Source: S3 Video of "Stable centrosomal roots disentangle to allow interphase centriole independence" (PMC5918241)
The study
The author uses live and super-resolution fluorescence imaging, genome editing and cell fusion to study fibres made of the protein rootletin at the centrosome, and how the two centrioles of a cell are positioned relative to each other. Centrioles are small microtubule-based structures; a centrosome consists of centrioles surrounded by a protein coat, the pericentriolar material.

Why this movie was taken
It is part of the single-cell live imaging of centriole position, done in several human cell lines to complement counts from fixed cells. Here the cells are Cal51 (a diploid human breast cancer line) expressing GFP-Centrin1, which marks centrioles (green). No drug treatment is mentioned for this movie. Rootletin, the pericentriolar material and DNA are not labelled. It is a single panel; each frame is a maximum-intensity projection of a 3D confocal stack, so distance in depth is not visible. Frames are 12 min apart; 101 frames, about 20 h in total. No clock or scale bar is printed, and the pixel size is not given.

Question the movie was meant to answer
How are the centrioles of a living cell positioned relative to each other, and does this change or stay the same over time?

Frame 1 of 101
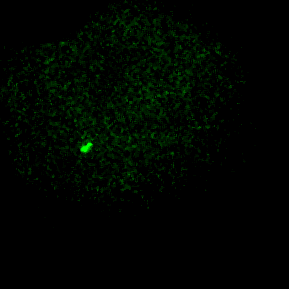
The cell keeps its centrioles together at one site: GFP-Centrin1 is concentrated in a single compact, two-lobed body, with no second focus elsewhere in the cell. Centrin sits inside the centriole barrel toward its distal end, and a soluble pool fills the rest of the cell, which explains the faint speckle outlining a broad cell body. That spread shape, with one centriolar site rather than two opposed poles, fits interphase, although DNA is unlabelled and the exact stage cannot be read.

The two lobes, one larger than the other, are probably neighbouring centrioles almost touching. They could be the two parental centrioles of a G1 cell, or include a parent with a daughter, which usually carries less centrin. Overlap in depth could also hide centrioles or make them look closer than they are.

In other work, human cells enter G1 with two centrioles, duplicate them in S phase, and separate the two pairs to build the mitotic spindle. Between divisions, a linker containing rootletin fibres and the proteins that anchor them, such as C-Nap1, holds the parental centrioles together, while microtubule forces can pull them apart. Following this untreated cell will test whether that closeness is stable or whether centrioles part and rejoin during interphase.

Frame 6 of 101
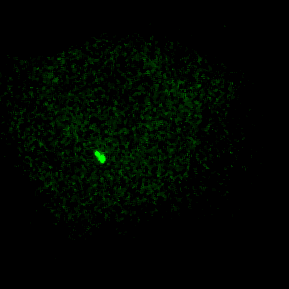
The two centriolar units loosened and came back together within the hour. They stayed in contact through about 24 min while the pair turned, showed a clear gap at 36 and 48 min, roughly one focus wide, and touch again now. Each focus can therefore move on its own, which argues against the two lobes being a tightly engaged mother and daughter. More likely they are the two parental centrioles, each perhaps carrying an unresolved daughter.

The short, reversible gap suggests a flexible tether that lets the centrioles shift under microtubule or actomyosin forces without losing each other. Rootletin fibres are the likely linker, but they are unlabelled, and balanced forces alone could also bring the centrioles back. Part of the change may be tilt, since a pair stacked in depth looks closer in projection. The cell stays spread and the gap closes, so this is not spindle-pole separation.

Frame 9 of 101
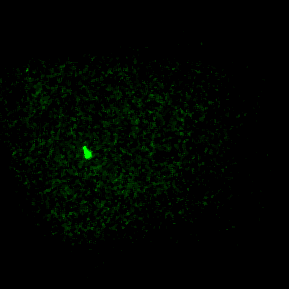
The two centriolar units have stayed together for the whole 36 min, travelling as one while still shifting against each other. In the first 12 min they moved about one pair-length without parting, then largely held position. Their outline changed at every time point: a compact two-lobed body, a single oval, and now a large focus with a small lobe at its tip.

Shared movement with changing internal arrangement fits a close but flexible linkage, with microtubule or actomyosin forces acting on the centrosome as a whole. The cell margin also reshaped, so some of the travel may simply be the cytoplasm carrying the pair along. The oval probably reflects partial stacking in depth, so neither a fixed spacing nor a true merger can be inferred. The earlier gap has not recurred, which favours brief loosening over progressive separation, though 36 min is short and gaps between time points could be missed.

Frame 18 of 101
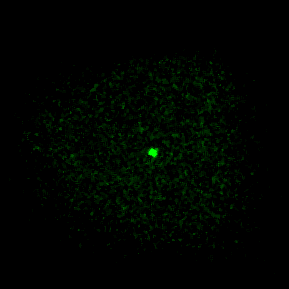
The two centriolar units parted much further than before, then rejoined: within 12 min they lay about four focus-widths apart, kept that spacing through 36 min while both shifted together, and were touching again by 48 min. They stayed paired at every later time point through 108 min, turning and now forming one compact body. Closeness in this cell is therefore recoverable rather than fixed, and the earlier hint that loosening would stay slight no longer holds.

The gap both opened and closed within single 12 min intervals, which suggests active transport. Microtubules are the likeliest track: in human cells lacking the linker they keep centrosomes near each other, without needing dynein or actin (PMC4441491), and the minus-end motor KIFC3 can pull centrosomes together (PMC9597181). The linker could re-engage afterwards. Whether rootletin fibres stretched, detached or remained attached cannot be told without a label. Tilt alone cannot explain the wide gap, though it may contribute to the present compactness.

The reunited pair also moved toward the cell's middle, further than the cell itself shifted, consistent with microtubule-based centring. The cell stayed spread and the units rejoined, so this was not spindle-pole separation.

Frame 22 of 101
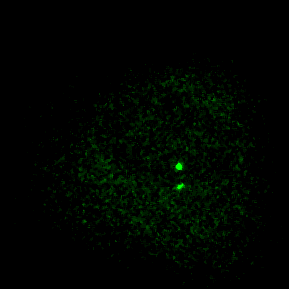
The centrioles are again cycling between close and parted, showing that cohesion in this cell is loose and repeatedly tested. The compact body seen at the start opened into two units with a small gap by 12 min, came back into contact by 24 min, stayed side by side with barely a gap at 36 min, and have now moved apart to about two and a half focus-widths between centres. That is narrower than the earlier wide excursion.

The units also travelled together, about five focus-widths overall and further than the cell body shifted, with their axis turning. Shared transport thus continues while spacing varies, as expected if microtubule motors pull on both centrioles and a compliant rootletin linker, or balanced forces alone, limits their separation. The pair no longer sits so near the cell's middle, so the centring I suggested is at best weak.

Each unit is sometimes elongated, which could reflect an unresolved daughter, tilt or motion. The cell remains spread, without evidence of mitotic entry, so whether this gap closes is the next test.

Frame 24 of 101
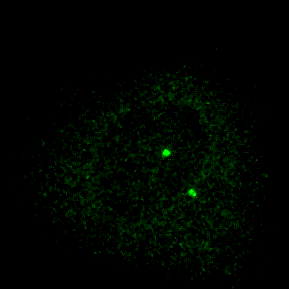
The gap did not close: the two centriolar units have now parted further than at any time seen so far. For the first 12 min they travelled together by more than one focus-width with their spacing almost unchanged. In the next 12 min the spacing more than doubled, to about six focus-widths, as both units moved in roughly opposite directions. Shared transport thus gave way to independent movement, suggesting that any remaining linker is slack, stretched or released, while microtubule motors or actomyosin pull or push the units apart. Unlabelled rootletin leaves those options open.

The unit now nearer the cell margin resolves into a larger and a smaller lobe, strengthening the idea that it holds a parent and a daughter centriole. The other stays compact, perhaps because its daughter is hidden by orientation. If duplication has occurred, this could be an early step of G2 centrosome separation, but the cell remains spread and an earlier wide gap closed within 12 min, so another reversible excursion is equally plausible.

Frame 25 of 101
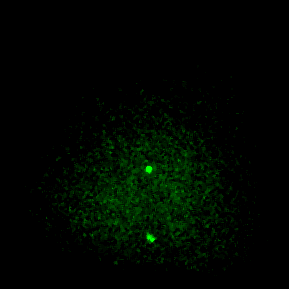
The cell is now probably entering mitosis, with the two centriolar units separating toward future spindle poles. Their spacing widened again in 12 min, from about six to eight or nine focus-widths. Both moved in roughly the same direction, but the two-lobed unit travelled much further, so one outran the other rather than both retreating symmetrically.

The cell body changed too: its soluble GFP-Centrin1 is denser centrally, the dimmer interior is less evident, and the faint margin has drawn in on one side. That fits rounding, perhaps with loss of the nuclear boundary, and the units now flank the dense region's middle. In other cells, Nek2 dissolves the rootletin linker and Eg5 pushes the centrosomes apart at this stage.

The still two-lobed unit supports a duplicated pair, although the other remains compact. Without DNA or microtubule labels, a moving interphase cell remains possible, but another reversible excursion, which I had rated equally likely, now looks less so.

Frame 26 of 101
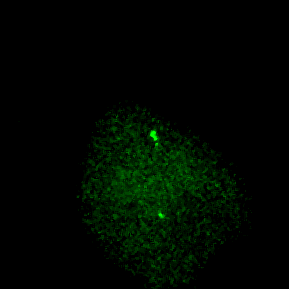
The cell is rounding into mitosis with its two centriolar units still separating, so entry into division now looks more likely than it did 12 min ago. The cytoplasm has drawn in on both flanks and has a sharper margin, as expected when cortical actomyosin contracts and adhesions loosen. No dim nuclear interior is evident, which fits nuclear envelope breakdown but does not prove it without a DNA label.

Both units moved the same way, but the leading one went further, widening the gap from about eight or nine to ten or eleven focus-widths. Eg5 probably pushes them apart as a spindle forms. One unit lies near the margin and the other deeper in the cell, so the axis may be tilted or still settling.

The formerly compact unit now shows two lobes and the other remains elongated, supporting a mother–daughter pair at each future pole. A faint third spot beside the leading unit may be a centrin-containing aggregate rather than an extra centriole.

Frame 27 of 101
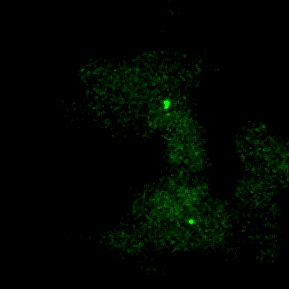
The cell is now most likely in late cytokinesis, so the mitotic entry suspected over the last 24 min has probably run through to division. In 12 min the compact, dense body has become two broad lobes joined by a narrower bridge, and each lobe carries one centriolar unit. An actomyosin ring working on the cell's middle would produce such a waist. Both units travelled about four focus-widths in diverging directions, widening their spacing from ten or eleven to about sixteen, as expected when anaphase spindle poles move apart with their daughters.

The lobes are ragged rather than round. That need not argue against division, because daughters often begin respreading while a bridge still joins them. Metaphase and anaphase were not resolved, and only about half an hour has passed since a dim nuclear interior was last visible, which is quick. Without DNA or microtubule labels, a motile cell stretching into two lobes remains a less likely alternative; it would not explain the preceding contraction of the whole cell so well.

The faint third spot still accompanies the larger unit, so it is probably associated with it. The other unit looks compact again, leaving its centriole number uncertain. The neighbouring cell-like body shows no clear centrioles and may be a separate cell or a connected lobe.

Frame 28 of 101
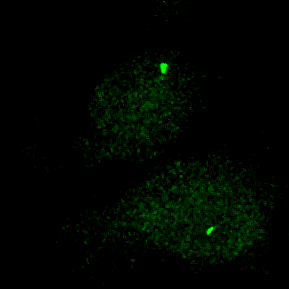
The cell has now most likely divided. The bridge no longer shows any soluble GFP-Centrin1, leaving two broad bodies that each hold one centriolar unit, which strengthens the reading of the waist 12 min ago as late cytokinesis.

The units moved apart again, from about sixteen to twenty-two focus-widths, and one now lies near the margin facing away from its sister, as expected of a former spindle pole. An actomyosin ring probably pinched the bridge, though a thin midbody link could persist unseen. Fission of a binucleate or motile cell is less likely but not excluded without DNA.

The formerly compact unit is elongated again, consistent with each daughter inheriting two centrioles, though neither pair is resolved. The faint spot still follows the larger unit. The neighbouring body has largely left its former position, perhaps overlapping the nearer daughter. Cohesion can now be followed separately in each daughter.

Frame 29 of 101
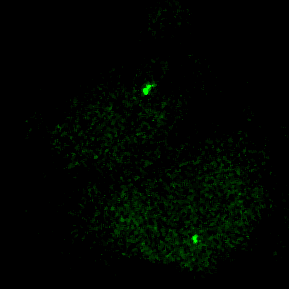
The two probable daughter cells are spreading and flattening against each other, as expected in early G1 when adhesions re-form and cortical tension drops. Each body covers a broader area with dimmer soluble GFP-Centrin1, consistent with thinner cytoplasm, and their margins now nearly meet across the former gap. Renewed contact does not undo the division reading, but the earlier gap could also have been thin, dim cytoplasm, so separation remains unproven.

The centriolar units stopped moving apart: their spacing eased from about twenty-two to twenty focus-widths as both shifted in a similar sideways direction, and the unit that lay near the margin moved inward. Microtubule-based centring may contribute, alongside cell reshaping.

That unit now shows a large lobe joined to a smaller one, with the faint spot beyond it, while its sister is only slightly lobed. This fits two centrioles per daughter, perhaps loosening after mitotic disengagement, but rotation could also have exposed the second lobe.

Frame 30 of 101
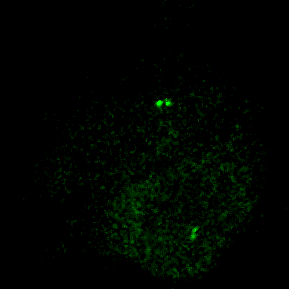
Both centriolar units now show themselves as pairs, the clearest support so far for two centrioles per daughter cell in early G1. In 12 min the unit with the larger lobe resolved into two similar foci with a narrow gap, and its sister lengthened into two touching lobes. After mitosis, separase and Plk1 normally disengage mother from daughter centriole, and a new rootletin linker can then join them. Loosening at both sites fits that, but rotation into the image plane could also reveal the pairs, and the gap is too small to prove disengagement.

The first pair travelled about three focus-widths inward while its sister barely moved, bringing the units from about twenty to seventeen focus-widths apart. Microtubule-based centring during respreading probably contributes. Soluble GFP-Centrin1 now fills the former notch, so the daughters appear to abut or overlap. With no visible boundary, a single cell with two separated centrosomes, including failed cytokinesis, remains possible.

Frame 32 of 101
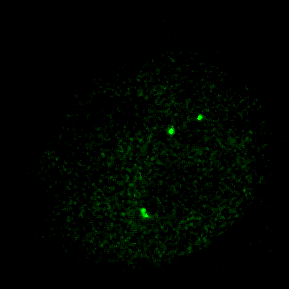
The two probable daughter cells now treat their centriole pairs differently: one pair separates while the other stays together. In the first pair, the gap widened steadily, from about one focus-width between centres to two and a half after 12 min and about four now. Even if tilt hid some of the earlier spacing, centrioles this far apart cannot be engaged, so disengagement at this site, which I had called unproven, is now well supported.

Both moved inward by about four focus-widths while diverging, so forces on each centriole outweigh any link between them. In other cultured cells, daughter centrioles roam in early G1 before a mature rootletin linker holds them; that may apply here, though mother and daughter cannot be told apart.

Its sister unit travelled further, mostly in the last 12 min, yet remains two touching lobes, so movement alone does not split a pair. It may still be engaged, or already linked. No boundary divides the cytoplasm, so failed cytokinesis remains possible.

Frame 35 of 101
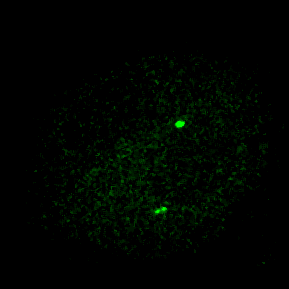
Both centriole pairs have now parted and rejoined, so centriole cohesion in these probable early-G1 daughters is dynamic and recoverable. The first pair, four focus-widths apart at the start, was a touching body by 24 min and is still compact. The second pair did the reverse first: it appeared about seven focus-widths apart at 12 min, was still about five apart at 24 min, then closed to about one within the last 12 min. That pair is therefore also disengaged, so its earlier compactness did not mean that it was still engaged or stably linked.

Such fast closure suggests active gathering along microtubules, perhaps by KIFC3, a minus-end motor that pulls centrosomes together in other human cells (PMC9597181), with rootletin possibly holding the centrioles once close. The two pairs parted and rejoined out of step, which points to forces local to each centrosome.

At 12 min the first pair's region briefly showed extra foci; centrioles or a cell moving while the stack was acquired would be recorded more than once, so these are probably not new centrioles. The same motion makes the second pair's spacing at that moment less certain than the gap at 24 min. With no boundary visible, incomplete cytokinesis and exchange between pairs remain possible.

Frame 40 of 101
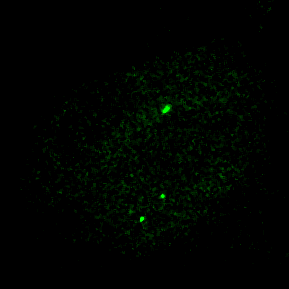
One centriole pair is loose while the other holds together. The pair touching at the start opened steadily, to about two, three, then five focus-widths by 36 min, on the same scale as the earlier gaps. It narrowed to about two at 48 min and is now back near four, so its last reunion did not lead to stable cohesion. Any rootletin linker there is probably immature, slack or released, leaving microtubule and actomyosin forces to set the spacing.

Around the widest opening, the outer centriole made most of the movement while the inner stayed almost still. In other cells, G1 daughter centrioles roam around a more stationary mother; that may apply here, but identities can be confused between time points.

The other pair travelled and turned as one compact, oval body throughout, consistent with linkage, though stacking in depth could hide small gaps. This contrast persists within one smooth outline, so local forces or linker state probably matter. The outline could mean tightly abutting daughters or failed cytokinesis.

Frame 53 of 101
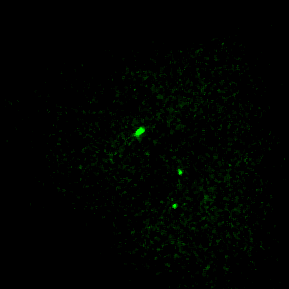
The two centriole pairs keep their contrasting behaviour: one stays cohesive while the other repeatedly parts, with a single brief reunion. The loose pair closed from about four focus-widths to contact by 12 min, but had reopened to nearly four by 24 min. It then varied between about two and five until 60 min, widened to nearly ten by 84 min, and has since fluctuated, reaching between eight and nine at 120 min before settling near four and a half. Contact was thus reached and lost within 24 min, so touching does not by itself re-engage a holding linker. Microtubule forces probably keep the centrioles in a shared region; in cells without the linker, microtubules do this (PMC4441491).

The cohesive pair travelled toward the margin and back as one body, sometimes two-lobed, so transport does not break its cohesion. Rootletin may hold it, though this remains unlabelled.

About five hours after the probable division, an immature linker explains the loose pair less well than before; persistent absence, slackness or release is likelier. A step in soluble GFP-Centrin1 runs beside the cohesive pair, with a dimmer flank on one side and a denser body around the loose pair. That favours two overlapping daughters, although no clear gap separates them and failed cytokinesis remains possible.

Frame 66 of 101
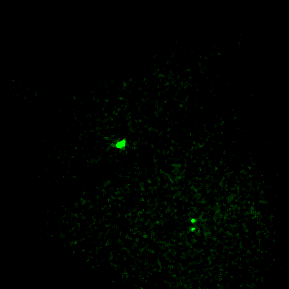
The loose centriole pair has nearly reunited about seven and a half hours after the probable division, so its long separation was not permanent. It swung between about seven and ten focus-widths for the first hour, narrowed to four at 72 min, then sprang to its widest gap so far, about thirteen, by 96 min. From nearly ten at 120 min it closed steadily through six and three and a half to about one within the last 36 min, while also shifting away from the cohesive pair. Such a sustained convergence suggests microtubule-based pulling, with KIFC3 a candidate motor from other cells (PMC9597181); the remaining slight gap leaves rootletin engagement unproven.

One loose centriole twice lay nearer the cohesive pair than its own partner, within about two focus-widths at 12 min and three at 60 min, yet moved off without joining it. Projected proximity therefore does not ensure capture, though depth or a cell boundary may have separated them. The cohesive pair stayed one compact body at every time point despite moving and turning.

Soluble GFP-Centrin1 is now denser around the loose pair, with a dimmer region around the cohesive one and a cleft starting between them. This favours two abutting or overlapping daughters over failed cytokinesis, but thickness differences within one cell could do the same.

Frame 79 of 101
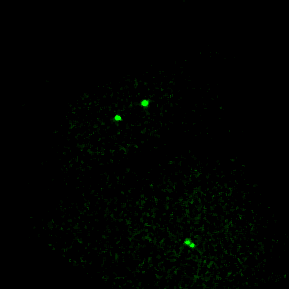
The two centriole pairs have swapped behaviour about ten hours after the probable division, so neither cohesion nor separation is permanent. The long-cohesive pair stayed compact while moving for more than 84 min, became two barely parted foci by 108 min, opened to about three focus-widths at 132 min, narrowed to two and is now about four apart. A linker that may have held for hours is probably released, slack or stretched, though rootletin is unlabelled and a balance of forces could also have shifted.

The loose pair's near-reunion did not hold: it reopened to more than four focus-widths by 48 min, closed to about one by 72 min, reopened to two, and now touches. Whether it has re-engaged a linker is unproven.

Each newly parted focus is larger than those of the other pair. This pair already carried more GFP-Centrin1 signal while it was one compact body, so the difference is not a recent gain; inherited centrin, unresolved daughters or a better-focused depth could explain it. A dim band, clear for most of the interval, divides the soluble GFP-Centrin1 between the pairs, strengthening the case for two daughters, although thin cytoplasm could look similar.

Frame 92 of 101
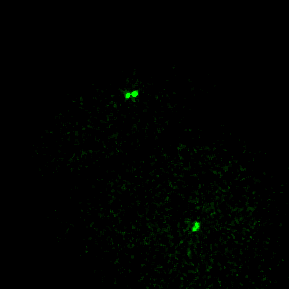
Both centriole pairs are now together, nearly 13 hours after the probable division: the newly opened pair has closed again and the formerly loose pair has stayed close. The first pair fluctuated between about three and four and a half focus-widths for the first hour, peaked near six at 72 min, then narrowed to under three by 132 min and was in contact by 144 min, as it is now. This closure, about 70 min from its widest gap to contact with the fastest part at the end, took place near the cell's outer margin and suggests sustained microtubule-based pulling, perhaps with a compliant linker. Whether rootletin re-engaged, or was ever lost, cannot be seen.

The other pair opened only to narrow gaps, at most about one and a half focus-widths between centres at 12 min, while its axis turned. That is its longest spell of closeness since it first parted, consistent with a working linker, though balanced forces could also keep it close.

The dim band between the bodies of soluble GFP-Centrin1 persists, with one pair on each side throughout, making two abutting daughters likelier than failed cytokinesis. The reopened pair's foci remain larger, still compatible with unresolved daughter centrioles.

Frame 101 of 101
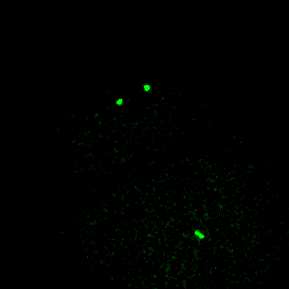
The cohesion regained by the first centriole pair lasted little more than an hour. The two touching centrioles turned by 12 min, looked compact at 36 and 60 min, and lengthened in between. They had a narrow gap at 72 min, then moved quickly to about three and a half focus-widths apart by 84 min and nearly five at 96 min; they are about four apart now. Contact alone therefore did not lock them together. Microtubule motors or actomyosin probably pulled them apart against a slack, stretched or released linker, though stacking in depth may have made the compact phase look tighter than it was.

The other pair stayed in contact at every time point while its axis turned, so rotation does not break cohesion. Apart from a few narrow gaps, it has been close for over four hours, consistent with a working rootletin linker.

More than 14 h after the probable division, the first pair could be starting G2 separation, but its cell stays spread and earlier gaps closed, so another reversible excursion is at least as likely. Overall, centriole spacing here is dynamic and regulated locally, with separation and reunion both recurring in interphase.

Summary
A centriole pair in these cells behaves as two mobile bodies that are repeatedly parted and regathered, probably by microtubule-based forces working against a flexible or intermittent linker. Rootletin is the likely linker but is unlabelled. From 0 to 4.4 h one cell's two GFP-Centrin1 units mostly stayed close, with reversible gaps (about four focus-widths from 1.8 to 2.2 h). From 4.6 h they separated without returning, as the cell contracted, lost its dim nuclear interior and then narrowed into two bodies; the units were about twenty-two focus-widths apart by 5.4 h. This was most likely division, although metaphase was not recognised and DNA is unlabelled.

Each unit then resolved into two foci. Both pairs parted and rejoined by 6.8 h. From about 7 to 13 h one pair stayed loose, up to about thirteen focus-widths on the same scale, with one brief contact at 8 h, while the other stayed compact. They then swapped: the loose pair became mostly close from about 14 h, while the compact pair opened from about 15 h, closed at 18 h, and reopened by 19.6 h.

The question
The movie answers partly. Centriole spacing changes over time: pairs alternate between contact and gaps of several focus-widths, sometimes within 12 min and sometimes over hours, and either state can last. Frame 1 shows a touching pair; frames 10–13 a wide gap and its closure; frames 29–35 two pairs parting and rejoining; frames 40–66 one loose and one compact pair, with a momentary reunion of the loose one in frame 41; frames 75–101 the reversal. Separation is therefore not confined to division.

The movie cannot give true distances, because depth is projected and no scale is given. It follows one cell and its probable daughters, so it cannot give frequencies. It also does not show whether rootletin engages or releases.

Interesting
1. The pairs of two probable sisters differ for hours, then swap. Linker state or local forces may switch independently in each cell. The contrast is clear; the cause is unknown. Image tagged rootletin with GFP-Centrin1 in many sister pairs, with a membrane marker to confirm division.

2. Wide gaps can close within 12 min (frames 12–13, 34–35 and 40–41), whereas another closure took more than an hour (frames 85–91), and contact may be lost again within 12 min (frames 41–42). Gathering and holding may therefore be separate steps. Fast closure is fairly sure, the mechanism speculative. In linker-deficient RPE1 cells microtubules, but not dynein or actin, keep centrosomes close (PMC4441491), and KIFC3 can pull them together (PMC9597181). Image every few seconds in 3D, with nocodazole, KIFC3 depletion or rootletin loss.

3. The pair that stays compact until frame 74 carries more GFP-Centrin1 signal than its sister from soon after division, and its foci still look larger once they part. The difference is thus not a late gain; it could be unequal inheritance, unresolved daughters or simply depth. Confidence is low, since the foci are saturated and focus and motion affect size. Fix after live imaging, count centrioles by super-resolution with a procentriole marker such as SAS-6, and stage cells with a cell-cycle reporter.

